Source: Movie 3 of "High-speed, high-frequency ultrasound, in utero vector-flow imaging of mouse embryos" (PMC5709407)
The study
The authors apply fast plane-wave ultrasound (18-MHz linear array) to Swiss Webster mouse embryos in utero, mother anaesthetised, and test whether blood flow can be mapped at fine temporal and spatial resolution.

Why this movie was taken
It shows conventional B-mode and Doppler displays of an E16.5 embryo in a plane containing the heart and umbilical cord. Top left: B-mode (grayscale anatomy), yellow box on the umbilical cord. Top right: speckle imaging, showing only pixels that change between frames after clutter filtering (moving blood). Bottom left: Doppler spectrogram (Hz) from the box; the yellow line marks the current time; bar 50 ms. Bottom right: colour-flow overlay, axial velocity only, red/yellow positive, blue/cyan negative, scale ±4.4 cm/s. The paper identifies the red cord vessel as umbilical artery and the blue as umbilical vein; the frames carry no anatomical labels. Acquisition 245 ms, 4 kHz effective frame rate; playback interval not stated. Scale bars 2 mm.

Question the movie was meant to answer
Where is blood moving in the heart and umbilical vessels, in which axial direction, and how does this change over time?

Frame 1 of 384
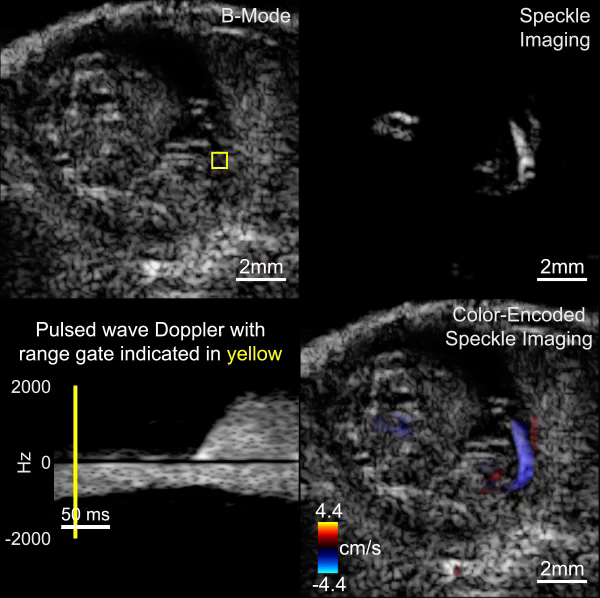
The embryo's heart and umbilical cord form one circuit with the placenta, which does the work of gas exchange while the lungs are fluid-filled. The ventricles drive deoxygenated blood out through the umbilical artery in pulses, and the umbilical vein returns oxygenated blood more steadily, because placental resistance and vessel compliance damp the pulse. Moving blood cells supply the signal, and only motion along the beam is given a sign, so vessels running across it can look falsely slow. The trace, already drawn in full, holds one arterial upstroke and no fall after it, so the 245 ms recording covers less than one beat, testing how cardiac output and cord flow are related in time.

The cord is now between arterial pulses. The umbilical vein carries strong, continuous negative flow along its curved length, while the artery beside it shows only a thin, weak positive signal. At the cursor, the gate records a venous band reaching roughly −900 Hz and almost nothing positive. Little or no arterial flow in diastole is common in mouse embryos at this stage: end-diastolic flow was found in 38% at E15.5 and 94% at E18.5 [PMC4227466]. A patch of moderate negative flow in the embryo's chest shows blood moving in the heart, perhaps during filling, though the chamber cannot be identified. The steep arterial upstroke lies about 120 ms after the cursor.

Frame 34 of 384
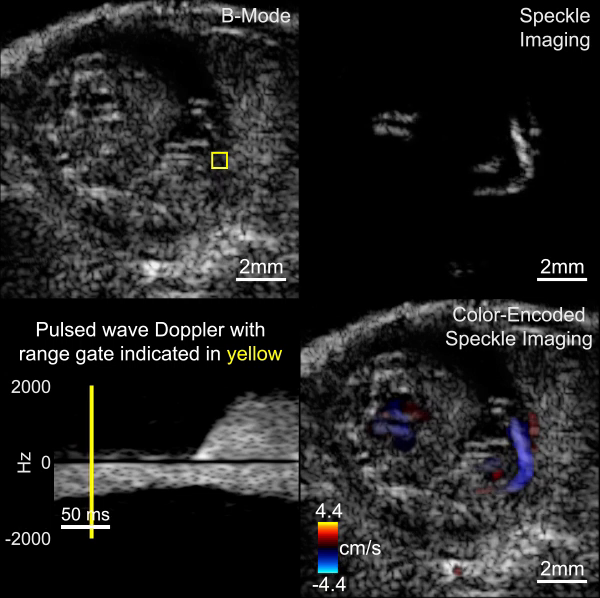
The heart becomes more active while the cord stays in its diastolic state. Over about 17 ms of recording, read from the cursor, the single patch of negative flow in the chest grows into a larger group of negative streams with a weaker positive region beside them, the change becoming clear in the second half of the interval. Blood is now moving in opposite axial directions in neighbouring parts of the heart, as expected if it enters more than one chamber or swirls as it enters.

I favour filling over ejection: the arterial upstroke in the cord is still about 110 ms away, longer than isovolumic contraction and pulse travel should take. Whether this is early relaxation or atrial contraction cannot be told. Some of the weak, dark signal could also be moving wall or valve that passed the clutter filter.

The umbilical vein keeps its steady negative flow, and the artery stays nearly silent, so this cardiac event has not visibly altered cord flow.

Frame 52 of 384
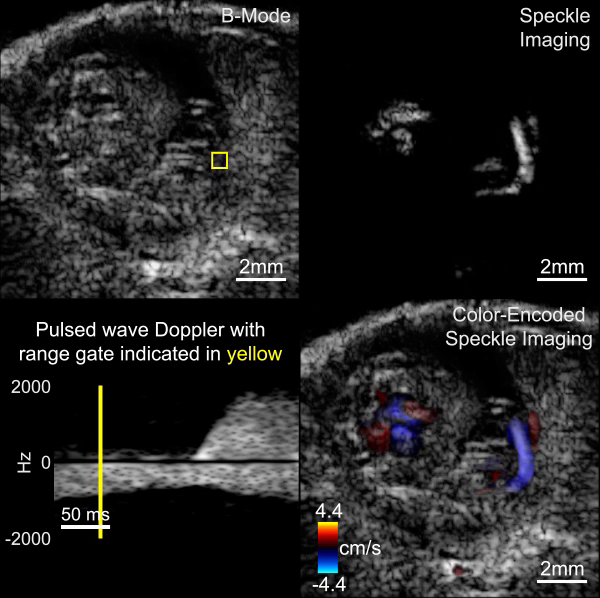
Blood motion in the heart is spreading and becoming more organised while the cord stays in diastole. Over about 9 ms by the cursor, a positive region builds up on the flank of the heart away from the cord, clear by mid-interval. The weak positive region on the cord side strengthens, and the negative blood between them speeds up, so negative streams now run between positive ones. The signs need care: blood in the hearts of sedated mouse fetuses reaches tens of cm/s [PMC3951091], above the roughly 9 cm/s that 4 kHz sampling can resolve along the beam, so some of these reversals could be aliasing.

This pattern fits blood entering chambers and turning back along their walls, or atrial and ventricular streams crossing the plane at different angles. Axial velocity alone cannot separate these, and wall motion may contribute at the edges. Filling still seems likelier than ejection, because the arterial upstroke is about 100 ms away.

The umbilical vein holds its steady return near −900 Hz. The artery beside it shows a slightly fuller positive patch, but the gate registers no pulse, so this is probably weak residual flow.

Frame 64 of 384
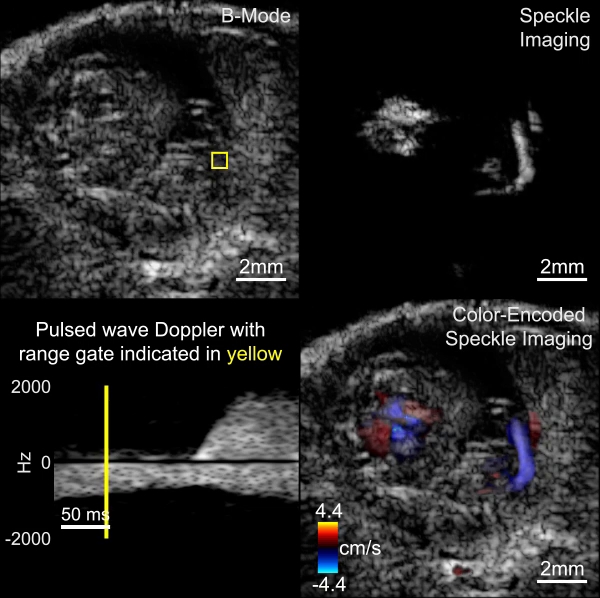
Inflow to the heart is still strengthening. Over about 6 ms by the cursor, moving-blood signal fills the gaps between the separate streams, and the central negative stream speeds up, with a small core now moving faster than its surroundings. That core lies against the positive region on the flank away from the cord, so opposing flows meet across a sharp boundary. A narrow inflow jet with blood recirculating beside it would produce this, but so would two chambers separated by a thin wall, or aliasing of a jet too fast for the sampling rate. The fuller signal probably means more blood is moving fast enough to pass the clutter filter, not that the heart holds more blood.

Atrial contraction now looks somewhat likelier than early relaxation: arterial flow was already minimal when recording began, suggesting late diastole, and in sedated mouse fetuses atrial contraction dominates ventricular filling [PMC3951091]. The missing previous beat leaves this unproven.

In the cord, venous return continues with no clear change and the artery stays nearly silent, its upstroke still about 90 ms away.

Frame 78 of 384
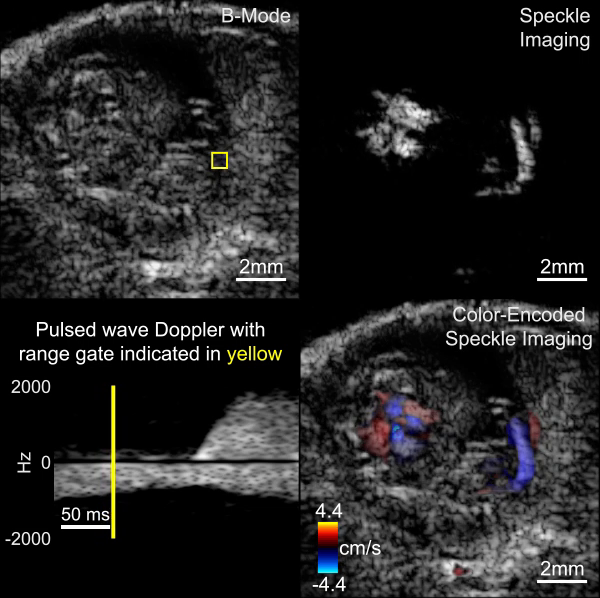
The heart's inflow seems to have stopped accelerating and is instead being redistributed. Over about 7 ms by the cursor, the fast core of the negative stream gets no faster, while the positive region on the flank away from the cord strengthens. Positive signal from the cord side also pushes inward, dividing the negative blood into separate upper and lower streams, and the gap between them becomes clear around mid-interval.

Blood that has entered is probably turning back along the chamber walls, so return flow grows as the jet levels off. A valve leaflet or septum moving through the plane could also split the stream, and blood crossing the beam would leave a similar gap. The arterial upstroke is still over 80 ms away, so filling remains likelier than ejection.

In the cord, the artery stays nearly silent. Venous return, steady until now, has begun to ease slowly on the trace, perhaps as placental inflow wanes between arterial pulses.

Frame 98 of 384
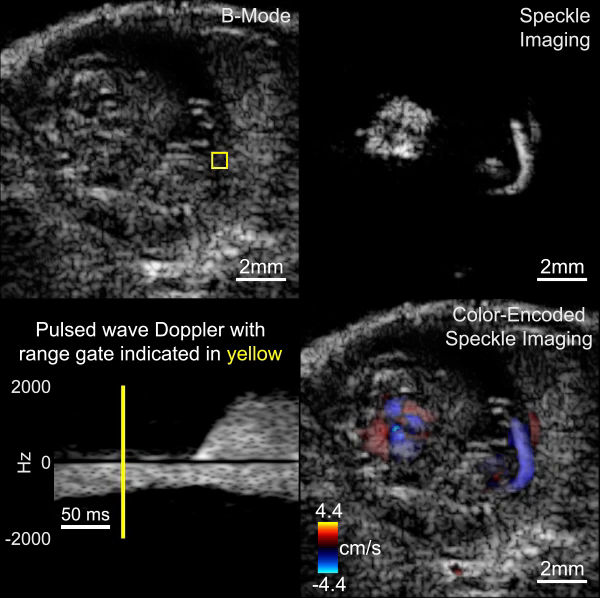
The heart's inflow is now holding rather than building, and blood movement is spreading more evenly through the chambers. Over about 10 ms by the cursor, the fast core of the negative stream persists at similar speed and the positive flow on either side keeps its place, though it covers slightly less area. Moving-blood signal, previously in separate bright clumps, becomes a rounder, more uniform patch, most clearly in the second half of the interval, while a positive extension at its edge fades. Incoming blood is probably mixing with blood already inside, although a shift of the heart through the plane could also even out the signal. The stable opposing streams argue against a leaflet sweeping through, but not against two chambers separated by a septum.

The weak positive strip beside the vein thins a little after its recent fuller spell, so residual arterial flow may be running down against placental resistance, or the signal may only be fluctuating. Venous return continues, still easing slightly on the trace. The arterial upstroke is about 75 ms away, so late filling remains the best reading, without proof of atrial contraction.

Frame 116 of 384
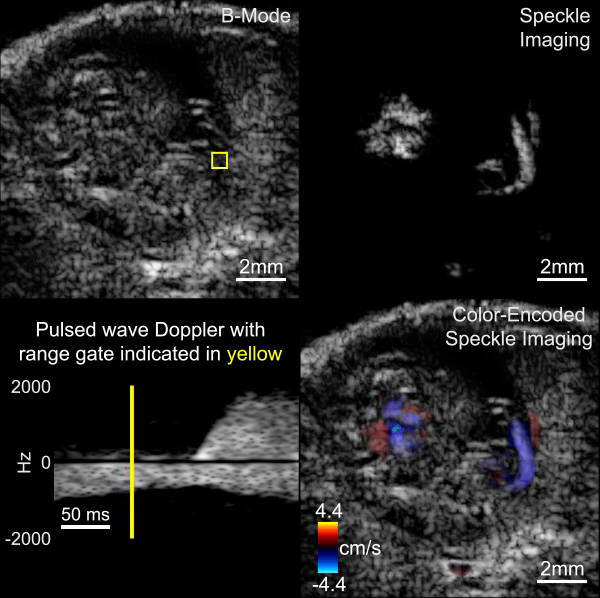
The heart is still taking in blood, but the counterflow beside the main stream is waning. Over about 10 ms by the cursor, positive flow shrinks on both flanks, most clearly on the cord side. The negative streams close the gap between them into a nearly continuous band, while the fast core persists without clear acceleration. If the flanking flow is recirculation, its swirl is probably running down as inflow continues. If it belongs to another chamber, that chamber is slowing first, and a shift of the heart through the plane could mimic either.

The moving-blood signal turns patchy again, with a dark gap opening late in the interval, so the evenness I attributed to mixing was brief and weak evidence for it.

In the cord, the vein's moving-blood signal thins and dims slightly, consistent with the slow easing on its trace, probably as placental outflow falls between pulses. The artery shows only weak residual flow. Its upstroke is still about 65 ms away, so these changes are unlikely to mark the onset of ejection.

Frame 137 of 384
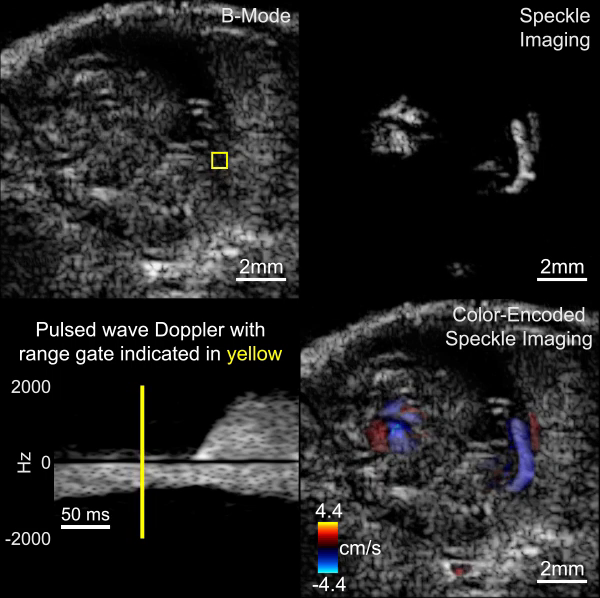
Inflow to the heart continues, but it is drawing into narrower, better-defined streams. Over about 10 ms by the cursor, the fast negative blood stretches along the edge of the dark gap that opened earlier, though its very fastest spots do not spread, while the moving-blood signal around it thins. The gap now persists, separating upper and lower streams, with only a thin positive strip left on the cord side. A septum or valve leaflet could lie in that gap, as could blood that is slow or crossing the beam. The positive region on the flank away from the cord goes on shrinking but becomes more compact and slightly stronger, so its counterflow is narrowing rather than dying away. Unequal changes on the two sides fit separate chambers or streams better than one swirl running down.

In the cord, the vein's bend toward the embryo loses some moving-blood signal while its straight segment persists, which may be fluctuation or part of the slow easing of venous return. The artery remains weak. Its upstroke is still about 55 ms away, so filling remains likelier than ejection.

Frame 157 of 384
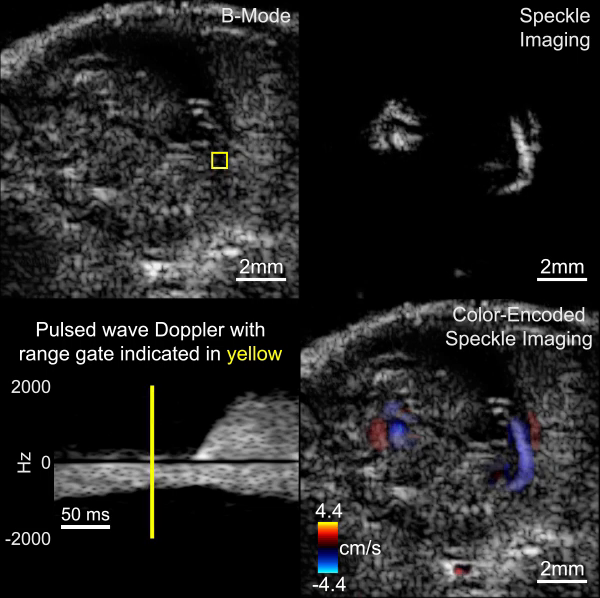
The heart's inflow is contracting toward one main stream and its counterflow. Over about 10 ms by the cursor, the upper negative stream shrinks and dims, and the positive strip on the cord side nearly disappears. The main negative stream becomes a compact, rounder core, its fastest spots fading, beside a positive region on the flank away from the cord that barely changes. Filling therefore may be slowing in part of the heart rather than stopping, or blood on the cord side may have turned across the beam: the authors' vector map of the same recording still shows fast flow there. The remaining pair could be a swirl outlasting its jet or two chambers split by a septum; axial velocity cannot separate them, and wall motion could carry the upper stream out of the plane.

In the cord, the vein's moving-blood signal narrows slightly, but its bend toward the embryo is again continuous, so the loss there was brief. The artery remains weak, its upstroke about 45 ms away, so ejection still seems unlikely.

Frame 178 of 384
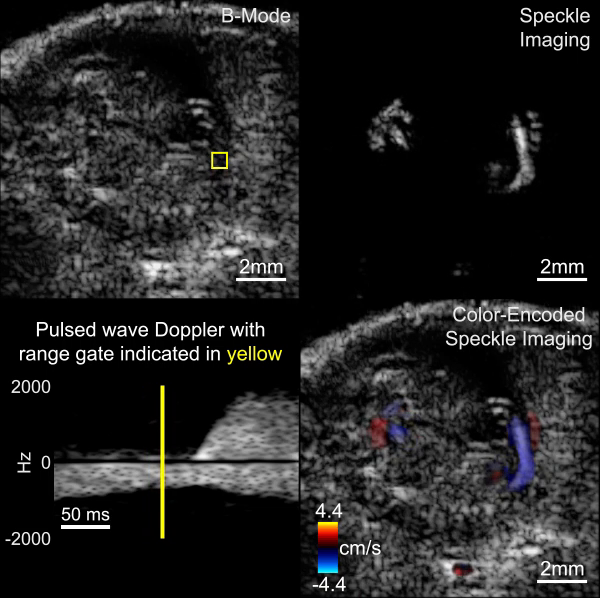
The heart's negative stream is now running down while its counterflow holds. Over about 11 ms by the cursor, the main negative core shrinks by about half and loses its faster centre, but the positive region on the flank away from the cord keeps most of its area and grows slightly faster. The moving-blood signal breaks into sparse fragments, with a weak upper negative stream remaining. Filling is probably ending in the part of the heart that carries the negative stream. The unequal change fits two chambers or two streams better than one swirl losing energy, which should weaken on both sides. Blood turning across the beam, or the heart moving partly out of the plane, could also remove the negative signal.

The arterial upstroke is now only about 35 ms away, so the ventricles may be nearing contraction, but no new stream marks ejection.

In the cord, venous return continues near its lowest level on the trace so far, around −700 Hz, so the vein is still conducting while the artery carries only weak residual flow.

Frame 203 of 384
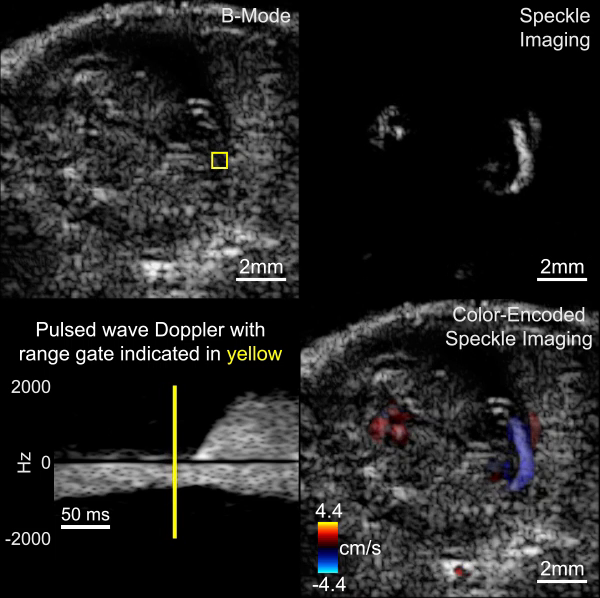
The heart appears to be switching from filling toward contraction. Over about 13 ms by the cursor, the main negative stream fades to nothing, and positive flow begins on its cord side, spreads inward and replaces it, joining the positive region that persists on the flank away from the cord. By the end, nearly all moving blood in the heart has a positive axial component. The moving-blood signal falls to its weakest level so far, as expected if the valves are shut and little blood enters or leaves.

The old stream slows and vanishes before the new one takes over, which looks more like real deceleration and reversal than aliasing, and the authors' vector map of the same recording turns at about this time. Early ventricular contraction probably stops inflow and redirects blood toward an outflow tract. The arterial upstroke in the cord is about 20 ms away, and isovolumic contraction lasts about 0.09 of the beat in mouse fetuses [PMC3951091], or at least 22 ms here, so the delay is plausible. A residual swirl, or wall motion bringing another chamber into the plane, remains possible, and no valve or outflow tract is visible to confirm ejection.

In the cord, the umbilical artery remains weak, while the vein still conducts continuously near its lowest rate so far.

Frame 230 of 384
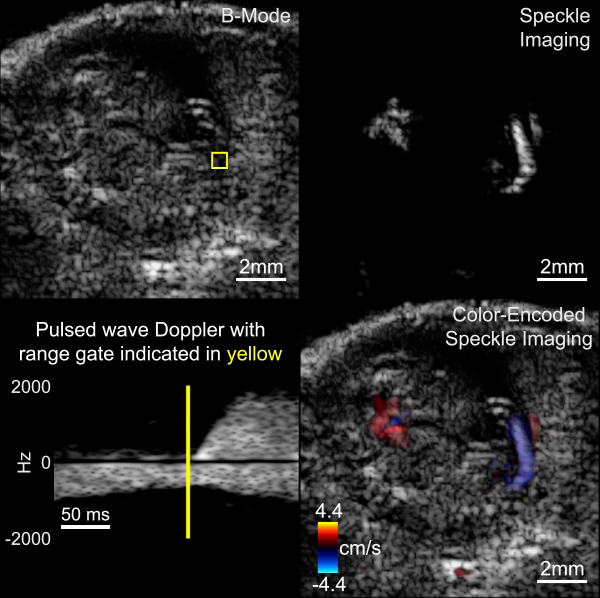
The heart's new positive flow is strengthening just before the pulse reaches the cord, as expected if the ventricles are passing from early contraction into ejection. Over about 14 ms by the cursor, separate positive patches join into a curved band, brighten near its lower end and extend along its upper edge, and the moving-blood signal fills out from its low point. That persistence makes leftover swirl from filling a less likely explanation than I allowed.

A small, slow negative core appears within the curve in the first half of the interval and stays. It could be blood turning back beside an outflow stream, a second chamber or great artery running at another angle, or a moving valve or wall; its low displayed speed does not exclude aliasing, because wrapped velocities can take any value. No anatomy here separates these.

In the cord, the umbilical artery remains weak, with its upstroke under 10 ms away, so pulse travel could explain the lag. Venous return has eased to about −600 Hz, its lowest so far, yet remains continuous, so blood still returns from the placenta between arterial pulses.

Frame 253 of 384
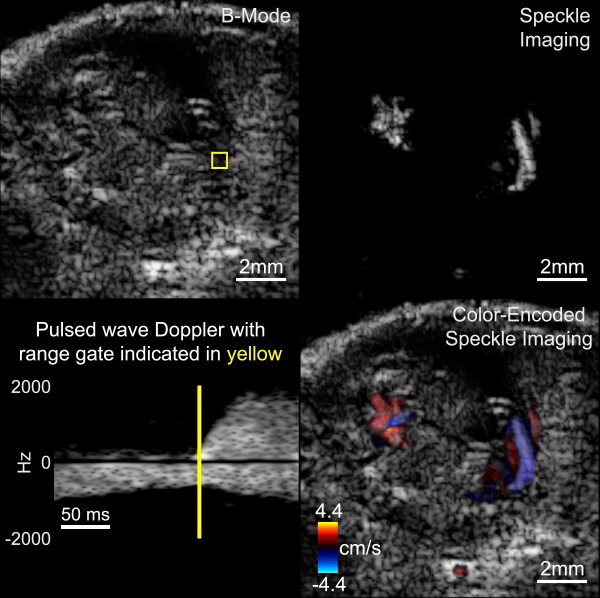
The ventricular pulse is now reaching the umbilical cord, as the cursor moves about 12 ms to the foot of the arterial upstroke. Slow positive flow appears along the embryo side of the vein before mid-interval, then extends toward the embryo, while the thin positive strip on the vein's other side barely changes. A slow negative stream also opens at the embryo end of the cord within a few milliseconds. It was silent in diastole and starts with the pulse, so it is probably arterial blood leaving the embryo on a stretch that runs away from the probe. The artery probably winds around the vein, so its segments take different signs. Wall movement from the arriving pressure wave could add to this weak signal, but the rising trace supports blood acceleration.

In the heart, positive flow persists and develops a small, faster core, consistent with ejection gaining speed. The negative core beside it lengthens steadily toward the cord side, making a passing valve leaflet less likely and a second stream, perhaps in another chamber or great artery, more likely. Cord flow begins roughly 20–25 ms after positive flow took over the heart, supporting the contraction reading.

Venous return remains continuous near its minimum, not yet visibly boosted by the new pulse.

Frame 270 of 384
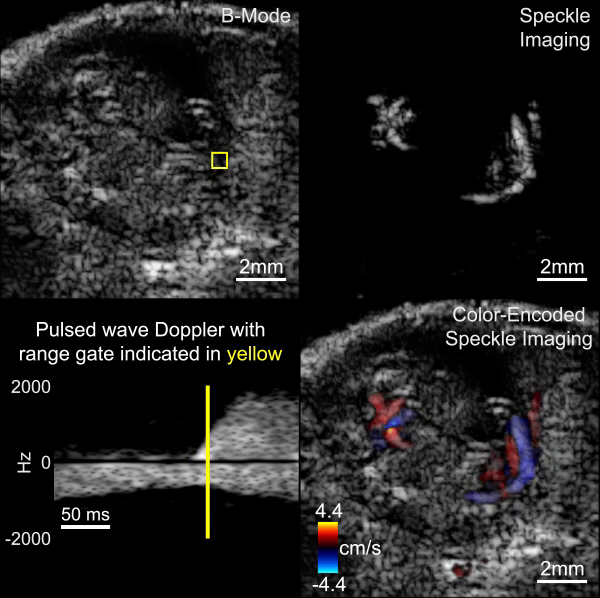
The ventricular pulse is now accelerating arterial blood in the cord. Over about 9 ms by the cursor, the arterial trace climbs from its foot to about 700 Hz, well short of its later plateau. Slow positive flow strengthens in the segments on the embryo side of the vein, and the thin strip on its other side lengthens away from the embryo, so stretches of artery respond within about 10 ms of one another, as a fast pressure wave would produce.

The negative stream at the embryo end strengthens in step with these segments and gains moving-blood signal from about mid-interval. Its timing is arterial rather than venous, and the authors' vector map of the same recording points it away from the embryo, so it is probably artery, although it lies beside the vein's bend and looks like its continuation. The vein's own trace is still at its minimum, near −600 Hz, so venous return has not yet visibly recovered.

In the heart, the fast positive core persists, consistent with continuing ejection. The negative stream beside it strengthens and a weaker negative patch grows below, dividing the positive band. Such sustained opposing streams favour separate outflow paths or chambers over a leaflet, though outflow recirculation and aliasing remain possible.

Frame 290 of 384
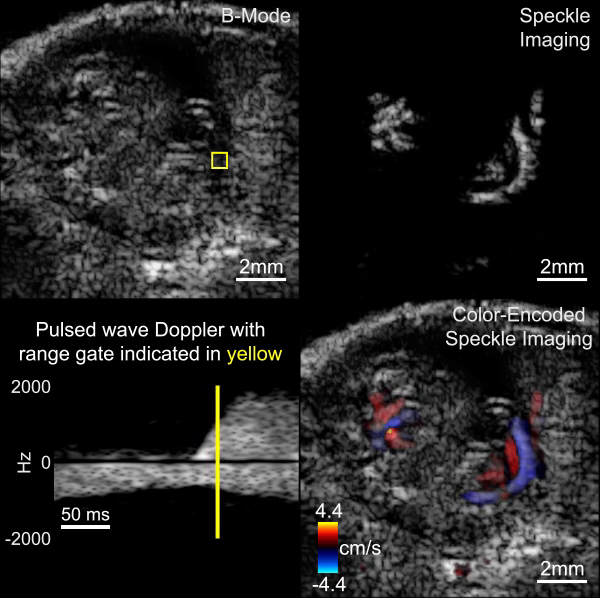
The umbilical artery is now in the steep part of its systolic upstroke, as ventricular ejection pushes blood toward the placenta. Over about 10 ms by the cursor, its fastest cells rise from about 700 to about 1,000 Hz, still below the later plateau. Along the embryo side of the vein, the arterial segment fills out and gains a faster core, and the negative stream at the embryo end strengthens with it, so this is accelerating blood rather than wall motion alone.

The vein stays continuous, and its trace begins to deepen again, so venous return is probably starting to recover after its minimum. The swelling artery could be squeezing the vein, or placental outflow could be rising after a delay. A weak negative fringe develops on the vein's outer side as the pulse builds; it could be a further arterial loop, slow venous blood or cord movement.

In the heart, the fast positive core persists and sharpens, while the weaker positive flow above it fades slightly. The lower negative patch enlarges, nearly joining the other negative stream. Ejection probably continues through a narrow stream, with the negative flow belonging to another outflow path, a filling atrium or recirculation.

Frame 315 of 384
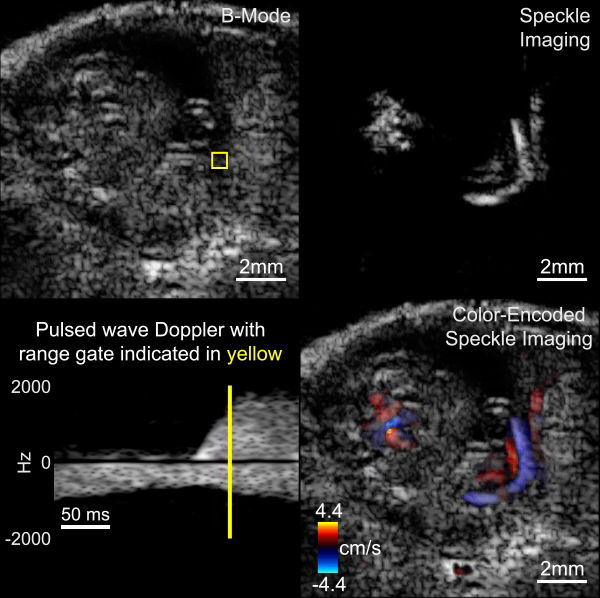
The umbilical artery is still climbing toward peak systolic flow. Over about 13 ms by the cursor, its fastest cells rise from about 1,000 to 1,300–1,500 Hz, only slightly more slowly than before, so ejection is still accelerating the blood, probably against growing placental resistance. The segment on the embryo side of the vein keeps a faster core, while positive flow on the vein's other side lengthens alongside it, so the pulse now moves blood along more of the artery.

The umbilical vein's trace deepens to about −750 Hz and its straight segment strengthens, supporting recovery of venous return. Squeezing by the swollen artery or a rise in placental outflow could each cause this. The negative stream at the embryo end also strengthens, but its timing follows the arterial pulse, so it is weak evidence for venous recovery.

In the heart, the fast positive core persists, consistent with continuing ejection. The negative stream beside it gains a faster core, and its upper and lower parts join. It may be a real opposing stream, perhaps a second outflow path, a filling atrium or recirculation, but where it meets the fast positive core across a sharp edge, aliasing cannot be excluded.

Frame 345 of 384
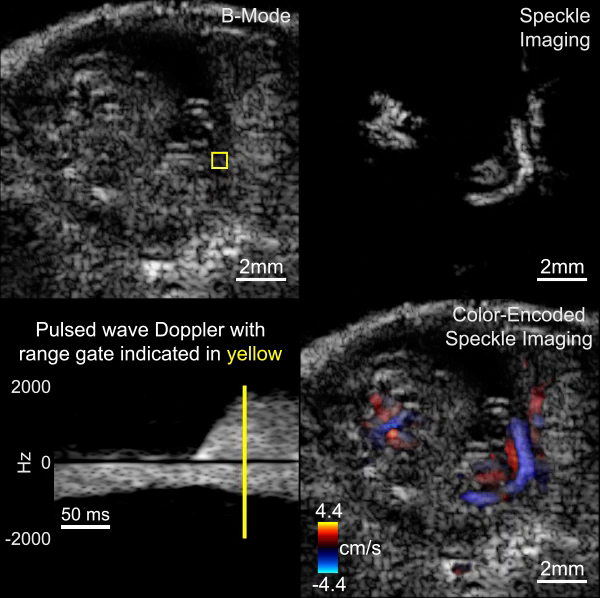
The umbilical artery reaches its systolic plateau, so ejection is now sustaining placental flow rather than accelerating it. Over about 15 ms by the cursor, the fastest arterial cells gain about 300 Hz, most of it in the first two-thirds, then level off at roughly 1,700 Hz. The arterial segments on the embryo side of the vein stay filled, and moving-blood signal becomes fuller in the lower one. Stretch of the arterial wall probably helps hold flow up.

In the heart, the positive core loses its fastest spot late in the interval, and the negative stream's bright centre dims while both keep their places. Ejection may be past its peak here, with cord flow lagging behind, although small shifts of the heart through the plane could do the same. The two streams weakening together fits linked outflow paths or recirculation somewhat better than an atrium filling independently.

The umbilical vein returns to about −900 Hz, close to its rate when recording began, so its earlier easing was probably part of a beat-linked fluctuation rather than a lasting fall.

